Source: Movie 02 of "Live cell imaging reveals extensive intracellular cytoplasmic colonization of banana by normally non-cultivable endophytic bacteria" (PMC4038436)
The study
The authors examine fresh, unfixed tissue sections, callus, cell suspensions and protoplasts of banana by live bright-field, phase-contrast and fluorescence microscopy, and ask whether the micro-particles (about 1 µm or less) seen inside the cells include endophytic bacteria, that is, bacteria living within the plant.

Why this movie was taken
It is a reference sample for comparison with the particles in plant tissue. It shows no plant tissue, only a pure culture of the endophytic bacterium Enterobacter cloacae in a thin film of water, under bright-field with a ×100 objective. The paper mentions no stain or fluorescent marker for this movie. Single panel; the blue clock at top right reads 00:00:00 in the first frame and 00:00:25 in the last, taken as hours:minutes:seconds, so about 25 s. There is no scale bar. Whether the focus was changed during filming is not stated.

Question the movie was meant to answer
What do the cells of this pure culture look like in size and shape, and what movement, if any, do they show?

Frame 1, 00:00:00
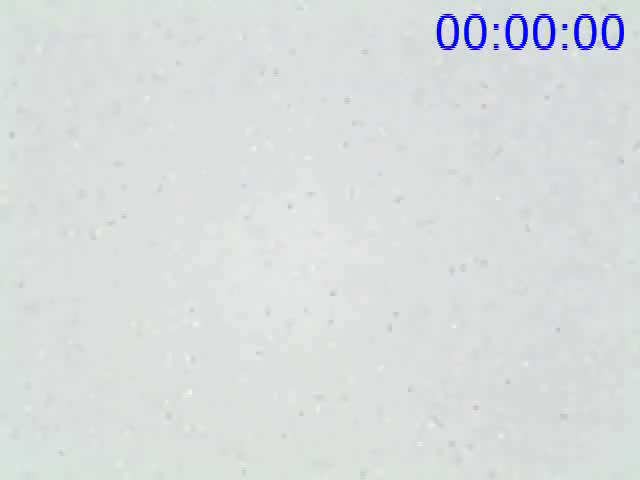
This is a population of single, free-living bacterial cells, *Enterobacter cloacae*, suspended in a thin film of water with no plant tissue around them. From other work, the species is a Gram-negative short rod, roughly 0.6–1 µm wide and 1–3 µm long. It typically carries flagella over its whole surface; rotary motors driven by proton flow across the inner membrane turn them, giving straight runs broken by tumbles. Cells this small are also jostled by water molecules, so even a non-swimming cell would jitter and slowly diffuse. The movie can therefore ask whether cells merely jitter, drift together with the fluid, or swim independently, and so provide a reference for the particles inside banana cells.

At the start, the cells are scattered through the film, mostly singly, with a few close pairs that could be recently divided sisters or chance neighbours. Many look like dots and some like short rods, as expected if rods lie at different angles, though the coarse image blurs true shape and there is no scale bar. Unstained cells show only by bending light, so the dark and bright ones are probably the same kind of cell at different depths. One frame cannot tell whether any cell is swimming.

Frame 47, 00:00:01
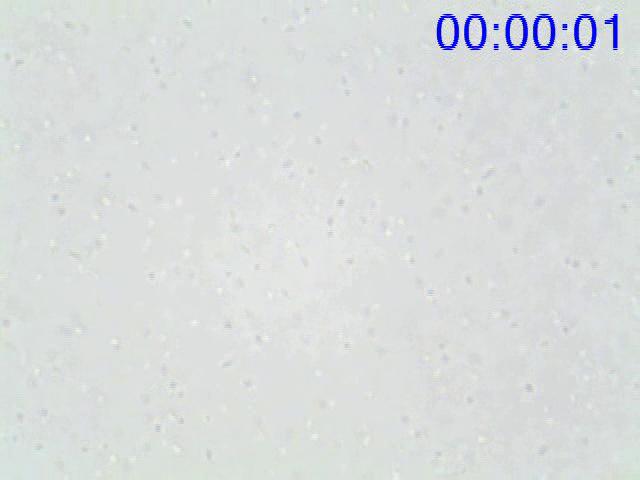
The cells that can be followed are being carried mostly by a slow current, with little sign of self-propulsion. A faint elongated rod, the dot-like cell near its end and several neighbours all shift in roughly the same direction, the rod by little more than its own length in about a second. Small differences in step and spacing are superimposed on this drift, as Brownian jostling would produce. In related flagellated bacteria, a running cell typically covers ten or more body lengths per second, so these cells are probably not swimming. Others are lost between frames, and a few swimmers could be among them.

The rod keeps nearly the same tilt as it drifts, probably a cell lying flat, or two sisters still joined end to end. More cells are distinguishable now, but division takes tens of minutes, so this reflects a less coarse image and perhaps cells changing depth.

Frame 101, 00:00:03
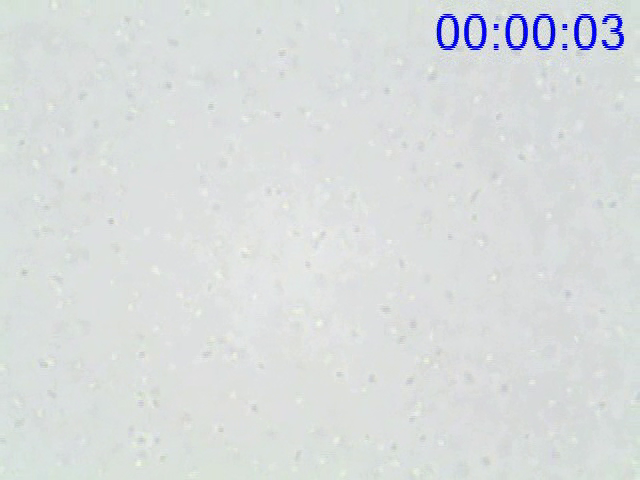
The cells are still being carried along together, with their own thermal jostling on top. The elongated rod and the dot-like cells around it shift the same way by nearly the same amount, the rod by less than two of its own lengths in about two seconds. Such a shared, slow displacement fits flow in the thin film, although stage drift would look the same. It does not fit flagellar runs, which would send neighbours in different directions.

The dot near the rod's end keeps company with it, but the gap between them fluctuates, so the two are probably separate cells buffeted independently. The rod also turns gradually to a steeper tilt, so the steady orientation noted earlier does not last. Brownian rotation can turn a free micrometre-scale rod this much in seconds; shear is another possibility. Some cells fade or sharpen, probably through changes in depth or tilt. None of the cells I can follow clearly swims, but fast ones could be missed.

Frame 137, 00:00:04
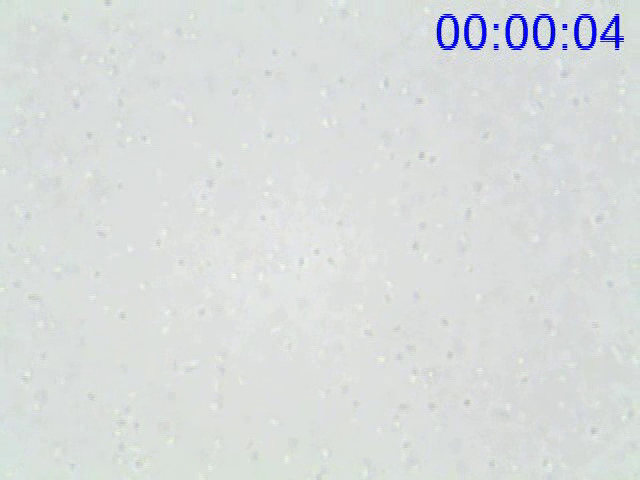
The cells are still passive cargo in a slow current, with thermal jostling superimposed, and the differences between individuals are now clearer. In just over a second, the rod moves about one of its own lengths. A dark, dot-like cell farther out moves roughly twice as far along a similar course, in small steps without a sudden run. Stage drift alone would shift every cell equally, so the cells must also be moving relative to one another. Brownian motion can separate micrometre-sized cells by about a body length in this time; faster flow at some depths in the film could add to it.

The bright cell beyond the rod's end drifts with the current but wanders sideways and then back, as expected of random collisions rather than directed swimming. The rod keeps turning steeper and looks shorter and fainter by the end, probably because it tips out of the focal plane; it has not shrunk or divided. No followed cell shows a clear flagellar run, though fast ones could be missed.

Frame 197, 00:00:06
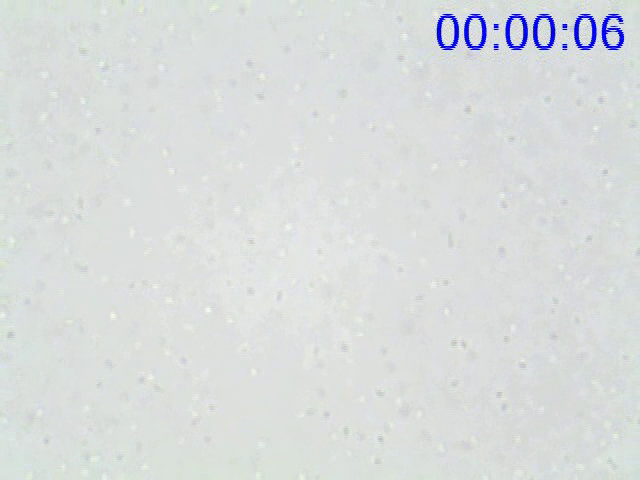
The cells are still being carried by the shared drift, and none that I can follow swims. The elongated rod advances by about two of its own lengths in roughly two seconds, in small regular steps. A second, brighter rod well away from it keeps its slant and shifts by a similar amount in almost the same direction until it becomes hard to see. Flagellar propulsion would rarely match distant cells this way. A bright dot-like cell beyond the first rod's end goes about half again as far, so the gap between them widens by about a rod's length. Brownian diffusion could cause this, or the two may sit at depths where the water moves at different speeds.

The first rod is again slender and distinct, which supports the earlier reading that it had tipped or left focus rather than shortened. Several dots line up briefly, but their spacing soon changes and some fade, so this is probably chance alignment rather than a chain of undivided cells.

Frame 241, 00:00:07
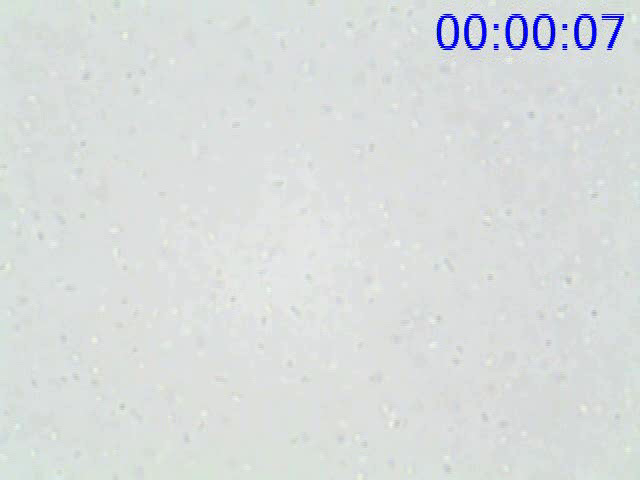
The cells are still being carried by the current, and Brownian rotation now shows more clearly. The elongated rod starts nearly upright and turns by about 30°, with most of the turn late in the interval, while advancing a little under two of its own lengths in about a second and a half. Random water impacts can turn a free rod of this size that far; a gradient in flow speed could also contribute. The rod does not lead off along its new axis, as a swimming cell would be expected to, so its orientation and travel appear uncoupled.

Two dark, dot-like cells farther out keep almost the same pace and course as the rod, each also slipping sideways. Another covers less ground along the current and veers more to the side late on, in small steps that fit jostling or a different flow layer. A faint cell appears beside the rod and is then lost, so it was probably a passing neighbour. No followed cell makes a clear run.

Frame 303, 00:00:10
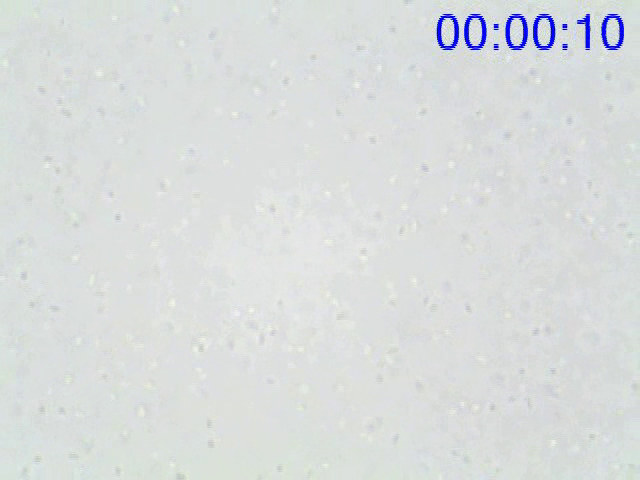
The cells are still carried by a slow shared current while Brownian jostling keeps changing their spacing and tilt. Two well-separated dark, dot-like cells drift along broadly similar courses by about two to three lengths of the familiar rod in roughly two seconds, in uneven steps with no sustained run. Another dark cell covers much less ground and takes a different course until it is lost, which again rules out stage drift alone. Different flow layers and diffusion could both contribute.

The familiar rod holds its slant at first, then fades among faint dots and can no longer be followed with certainty; it probably tipped or left the focal plane. Another slender cell becomes distinct elsewhere, then fades. Two dark cells stay close and drift together for about a second, so they could be sisters or chance neighbours. No followed cell clearly swims, although brief or fast runs could be missed.

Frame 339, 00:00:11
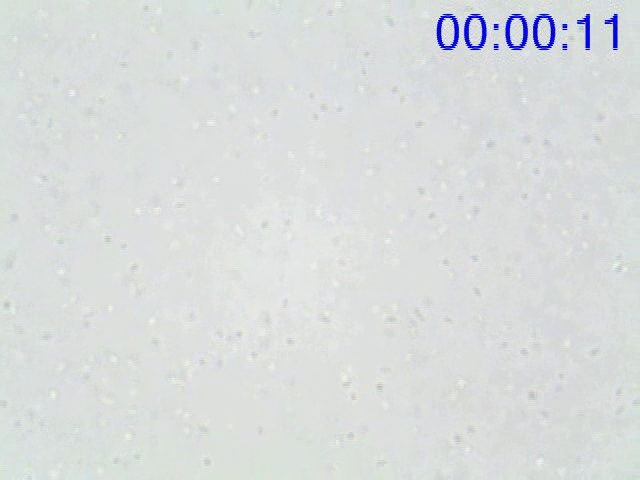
The cells are still drifting passively, with individual wandering on top. One dark, dot-like cell and a short rod well away from it both move steadily along similar oblique courses, each by about two to three cell lengths in a little over a second. Two other cells move about as far but on a clearly steeper course. A swimmer could veer like this, but small steps without a sustained run fit Brownian displacement or different flow layers better.

Two dark cells that start almost side by side end up nearly twice as far apart before one becomes hard to follow. They are therefore probably separate cells diffusing independently, not undivided sisters. The short rod turns to a flatter tilt while keeping broadly the same course, so its orientation again does not set its direction of travel.

Two slender, parallel rods also become distinct, probably by entering focus or tilting flat; video ghosting could double one cell. No followed cell clearly swims, though fast runs could be missed.

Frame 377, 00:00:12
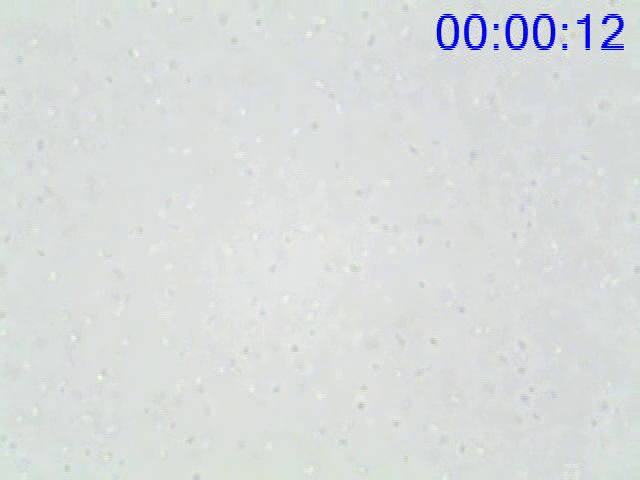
The cells are still being carried by a slow current, and a slanted rod now gives the most direct evidence here that its movement is not propulsion. It travels about two of its own lengths in a little over a second, largely broadside to its long axis. Flagella would push a rod-shaped cell roughly along that axis, so flow is the better explanation. The rod roughly keeps its slant, so Brownian rotation turned it little in this interval.

Three darker, dot-like or short cells around it keep similar courses and cover roughly the same distance in uneven steps, one on a steeper path. This fits shared flow with thermal jostling on top, and again no followed cell makes a clear run, though fast ones could be missed.

The two parallel rods noted earlier are no longer clearly separate, leaving one distinct rod. The second was probably a ghost image, or a neighbour that left focus; nothing shows the two fusing.

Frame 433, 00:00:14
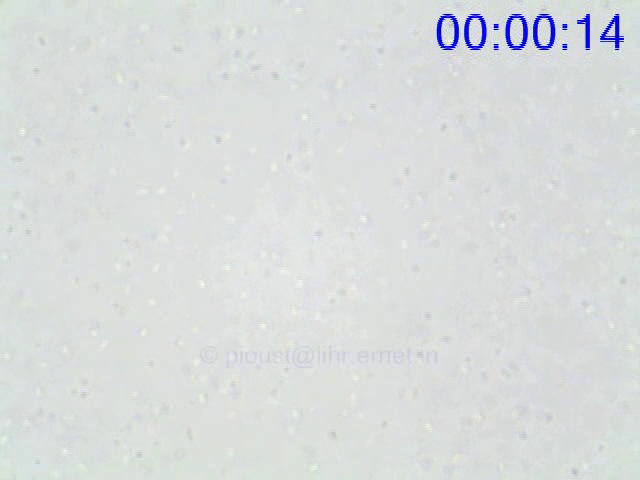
The cells remain in the shared drift, which runs on without a break: averaged over the field they advance about 2.5 dot widths per second throughout. Several dark, dot-like cells each cover roughly four to six dot widths in a little under two seconds along similar oblique courses. A few make little headway at first, but most cells are already moving at the usual pace then. Those hesitations are therefore probably single cells jostled against the current, not a common stop and start, and they give no sign of flagellar motors switching on.

The match between cells is not complete. One goes nearly half as far again as the others and so closes on a neighbour, while a third takes a steeper course. Brownian diffusion can explain most of this spread, and flow layers may add to it.

A loose group of dark cells spreads and partly fades, so it was probably a chance grouping rather than an attached cluster, its members changing depth or tilt. No followed cell makes a clear run, though fast swimmers could be missed.

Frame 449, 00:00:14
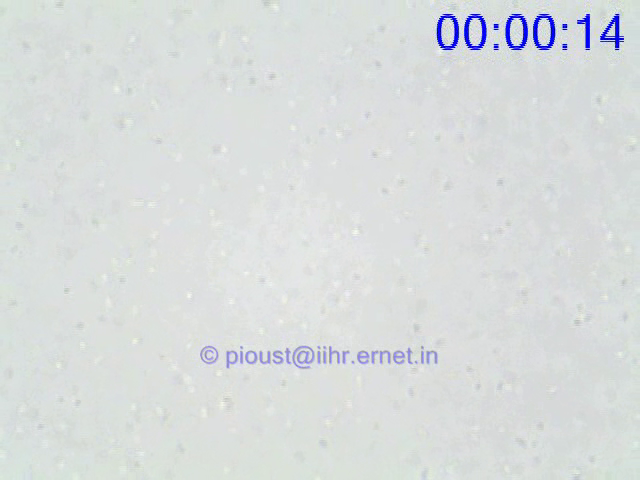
The cells are still drifting together, and the spread between neighbours again shows individual motion on top of that drift. Well under a second passes, and several separate cells, most of them dark and dot-like, shift on similar oblique courses by roughly one to two dot widths. One bright cell moves only about half a dot width, which again argues against stage movement alone. It could lie in a slower layer, perhaps near a glass surface, or random jostling could have opposed its drift.

Two neighbouring dark cells start on nearly the same course, but one slips more sideways late on, widening their gap by about a third. This small sideways step fits Brownian diffusion. Another dark cell fades as it moves, probably by changing depth or tilt. The shared direction is better evidence here than speed, since the interval is too short to exclude weak propulsion; no followed cell makes a clear run.

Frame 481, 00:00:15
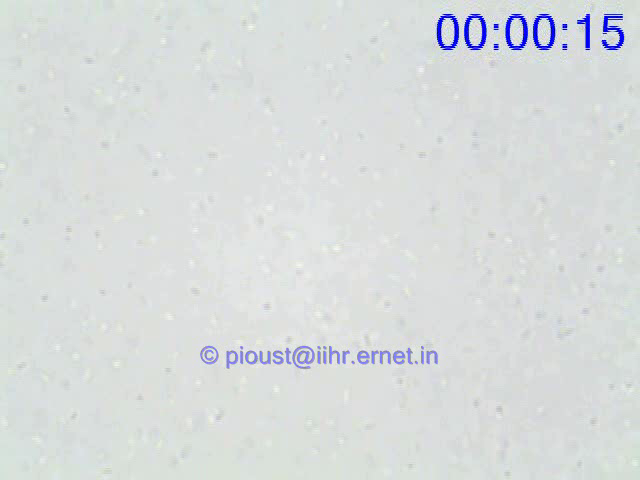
The cells continue their shared slow drift, and one compact group now travels together, which raises the possibility that a few cells are loosely attached. Three or so dark cells beside a brighter one shift by about three dot widths in a little over a second. They stay close while their arrangement changes, then become less distinct. Sticky surface polymers or incomplete separation after division could hold them together, but chance neighbours in the same flow layer would look similar over so short a time.

A bright cell well away from the group covers a slightly greater distance on a broadly similar course and looks more elongated partway through, probably as it tilts toward lying flat. A dark dot-like cell moves about as far but on a steeper course, and another near the group moves much less. These differences fit Brownian jostling and flow layers, as before. No followed cell makes a clear run, though fast swimmers could be missed.

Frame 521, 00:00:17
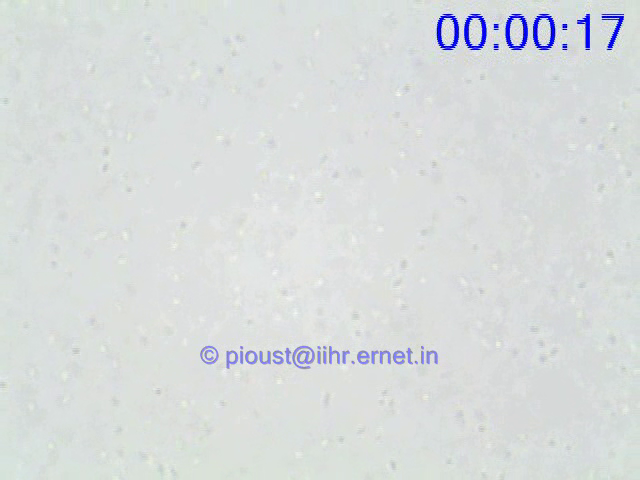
The cells are still carried by the slow current. The compact group seen earlier stays together for more than another second, shifting about four dot widths. Its three dark members keep the same triangle, each within about two dot widths of the others; two that had closed up move apart again, so the group looks looser by the end. Cells in this film each stray about one dot width from the shared drift in a second, in every direction, so free neighbours should by now have scattered noticeably. Weak attachment, perhaps through surface polymers or incomplete separation after division, is therefore becoming more likely than a shared flow layer, though the joint seems flexible.

A dark, dot-like cell beside the group follows a steeper course and covers only about half to two-thirds the distance, as expected if it lies in slower water or jostling opposes its drift. Elsewhere, a slanted rod becomes distinct midway, probably on entering focus. It then moves a little over its own length in under a second, obliquely across its long axis and with its tilt nearly unchanged, which again fits transport better than flagellar propulsion. No followed cell makes a clear run, though fast swimmers could be missed.

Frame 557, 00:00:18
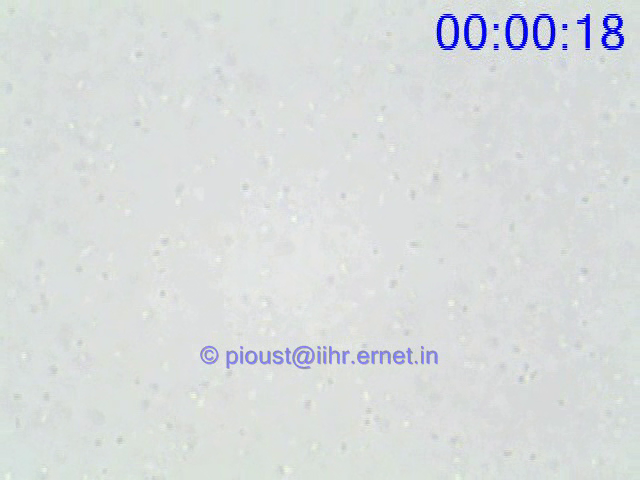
The cells are still being carried by the current, and a slender rod again travels without leading along its long axis. In a little over a second it moves about one and a half of its own lengths, turning from a slant to nearly flat and so ending up moving almost broadside. Flagella would not be expected to push a rod that way, so transport by the water remains the better explanation.

The trio of dark cells moves about four dot widths and keeps its triangular arrangement. Free cells jostled as strongly as those around it would have drifted apart by more than the triangle's own width since the trio was first noted, so attachment now looks probable. Shared flow alone would not cancel the independent jostling of each member. By contrast, two cells that began close together nearly double their gap, so they are probably unattached.

Courses range from the rod's steep path to a much flatter one taken by a dark dot-like cell, probably through jostling plus different flow layers. No followed cell makes a clear run, though weak or fast swimming could be missed.

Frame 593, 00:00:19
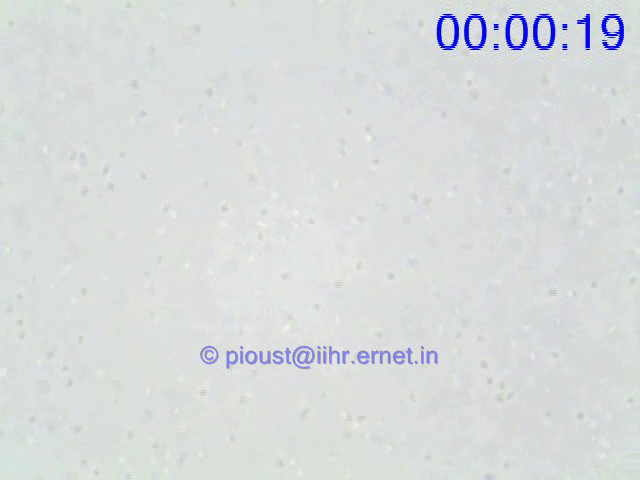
The cells are still being carried by the slow current, and a nearly flat rod gives another clear case of transport without propulsion. In a little over a second it moves about one and a half of its own lengths almost exactly broadside, with its tilt nearly unchanged. Flagella would push it roughly along its axis.

The trio shifts about four dot widths on an oblique course with its triangle intact. Another dark cell comes to lie close beside it, so that by the end four form a rough square with a fifth nearby; these extra cells could have drifted in or come into focus, and nothing yet shows that they are joined to it. The three original members keep their spacing in spite of the arrivals, which supports the earlier reading that they are attached. A second loose cluster farther along the drift behaves differently: its members change within about a second, as expected of chance neighbours.

A dark, dot-like cell well away covers only about half the trio's distance, consistent with slower water or opposing Brownian steps. No followed cell makes a clear run, though fast swimmers could be missed.

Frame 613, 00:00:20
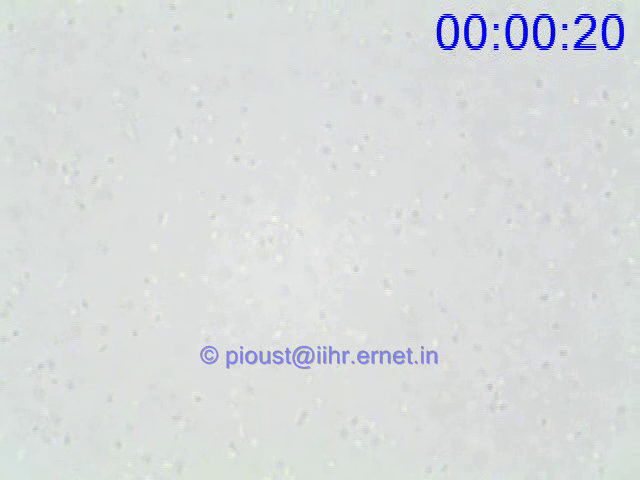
The cells are still being carried by the shared current at much the same pace: most of those I can follow move about one to two and a half dot widths in roughly two-thirds of a second. Some dark, dot-like cells nearly stop advancing in one direction and then resume. The field as a whole does not stop with them, so this is probably jostling of single cells against the current rather than the flow or any motor switching.

Individual differences remain. One dark cell moves about one dot width while a neighbour covers roughly twice that, and courses range from shallow to steep, as jostling and flow layers would produce. A slanted rod elsewhere shifts by less than its own length, perhaps in slow water near the glass.

A bright, dot-like cell comes to look like a slanted rod while moving little, probably by tilting flatter rather than growing. The trio of dark cells stays together with a further cell close by, while one or two of its members fade for a moment; two of the three draw closer, as parts of a flexible cluster could. No followed cell makes a clear run, though fast swimmers could be missed.

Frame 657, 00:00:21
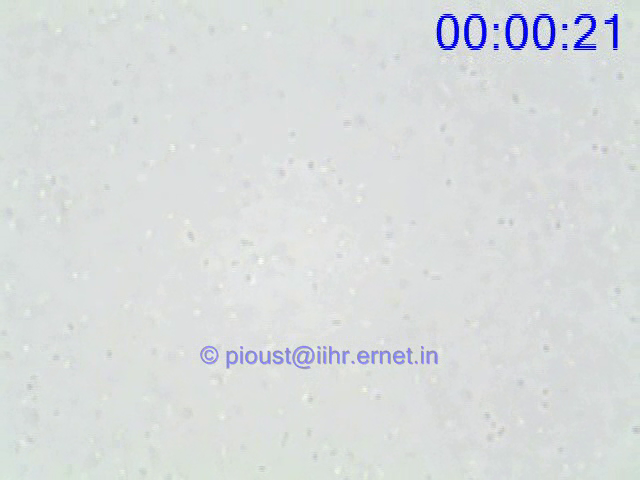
The cells are still passive cargo in a shared drift that keeps its usual pace. One dark, dot-like cell covers about six dot widths in around a second and a half, in uneven small steps. A group nearby moves about four dot widths on a steeper course, while a cell not far away manages only about two before it fades. Neighbours differing this much rule out stage movement as the whole cause. Brownian jostling can give much of such a spread in this time, and slower flow near the glass probably adds to it.

The trio of dark cells is still together, still beside the cell that came alongside it. Its internal spacing changes, ending more compact, but no member strays. That fits cells joined by a flexible link better than neighbours that merely share a flow layer. Elsewhere, two close dark cells swing from nearly end to end to side by side, as expected of thermal rearrangement or shear.

Fewer cells are distinct by the end; a change of depth, focus or image quality is more likely than cell loss. No followed cell makes a clear run, though fast swimmers could be missed.

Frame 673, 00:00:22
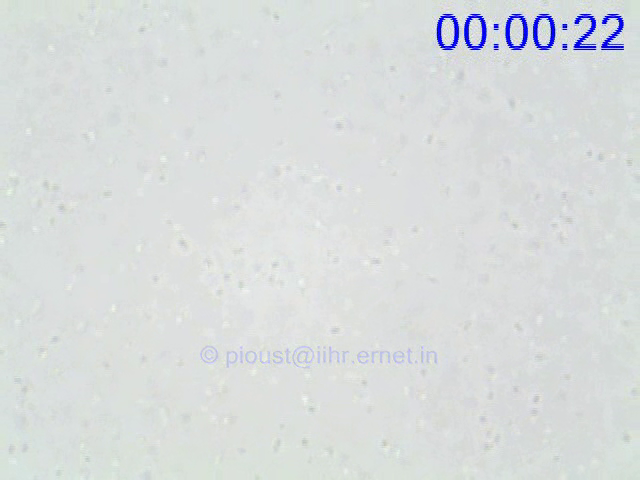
The current still carries the cells at close to its usual pace. In about half a second, most followed cells shift around one dot width, which is what that pace gives in so short a time. Over such an interval thermal jostling is nearly as large as the drift, so courses differ: one dark cell moves almost entirely sideways, another hardly moves overall, and a third covers about twice the usual distance. Random steps of up to about a dot width can explain much of this scatter without swimming, and no followed cell stands out from its neighbours with a sustained run. Weak or very fast swimming could still be missed.

Several small dark cells become distinct near the middle of the field, which supports the earlier reading that cells had faded through focus, depth or image quality and had not been lost. The new cluster is too brief to show attachment; the older trio, by contrast, is still together.

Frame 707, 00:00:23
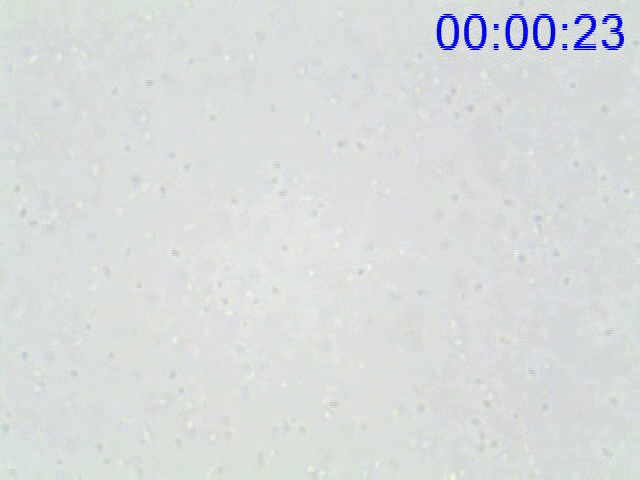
The cells are still being carried passively in the shared drift. Two well-separated dark, dot-like cells each move about two to three dot widths on nearly parallel oblique courses in just over a second. The pace is slightly uneven: the whole field slows by about a quarter for a moment near the end. A change shared by every cell points to the current or slight stage movement rather than to independent flagellar motors.

Later, two neighbouring dark cells part: one almost stops while the other keeps slipping sideways, widening their gap by roughly a quarter. Stage movement alone could not do this. Brownian steps or different flow layers could, and the two are probably unattached. Another close pair swings from slanted to upright before its lower member fades, most likely through a change of depth or tilt.

The cluster near the middle stays loose, and I cannot match its members well enough to test attachment. The long-lived trio, now near the edge of the field, keeps its triangle. No followed cell makes a clear run, though weak or fast swimming could be missed.

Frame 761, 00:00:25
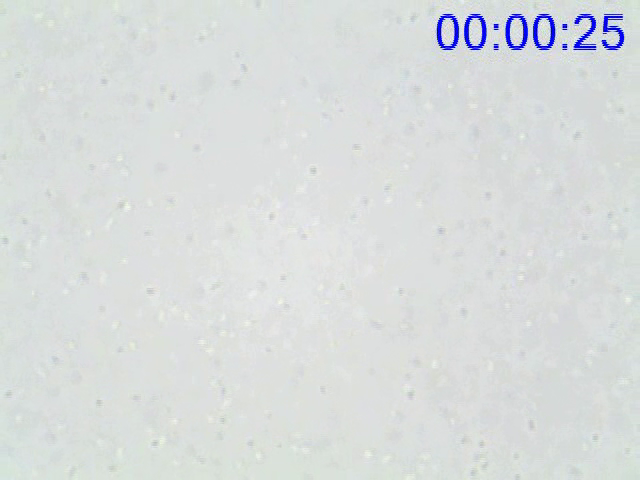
The cells end the movie as passive cargo, with jostling and flow layers still separating neighbours. In a little under two seconds, two well-separated dark, dot-like cells each cover about five dot widths in small steps. One keeps a steep course, while the other starts steeply and turns sideways late on. Another goes only about half as far as that second cell before fading. Two cells that begin almost touching roughly double their gap, then close slightly and swing around, so they are probably unattached. The trio is the exception: its three members are still together near the edge of the field, about 11 s after they could first be made out, so they are very probably joined. One dark cell broadens into a faint blur as it drifts, probably by changing depth.

Over 25 s, no followed cell made a clear run. In other work an *Enterobacter* strain swam during exponential growth but was nonmotile after overnight growth [PMC9241836], so culture age or mounting may explain this rather than an inability to swim; fast swimmers could also have been missed. As a reference, the culture shows dots and short rods whose apparent shape changes with tilt and focus. Similar jitter inside banana cells would therefore not by itself identify bacteria, since any micrometre-sized particle can jitter.

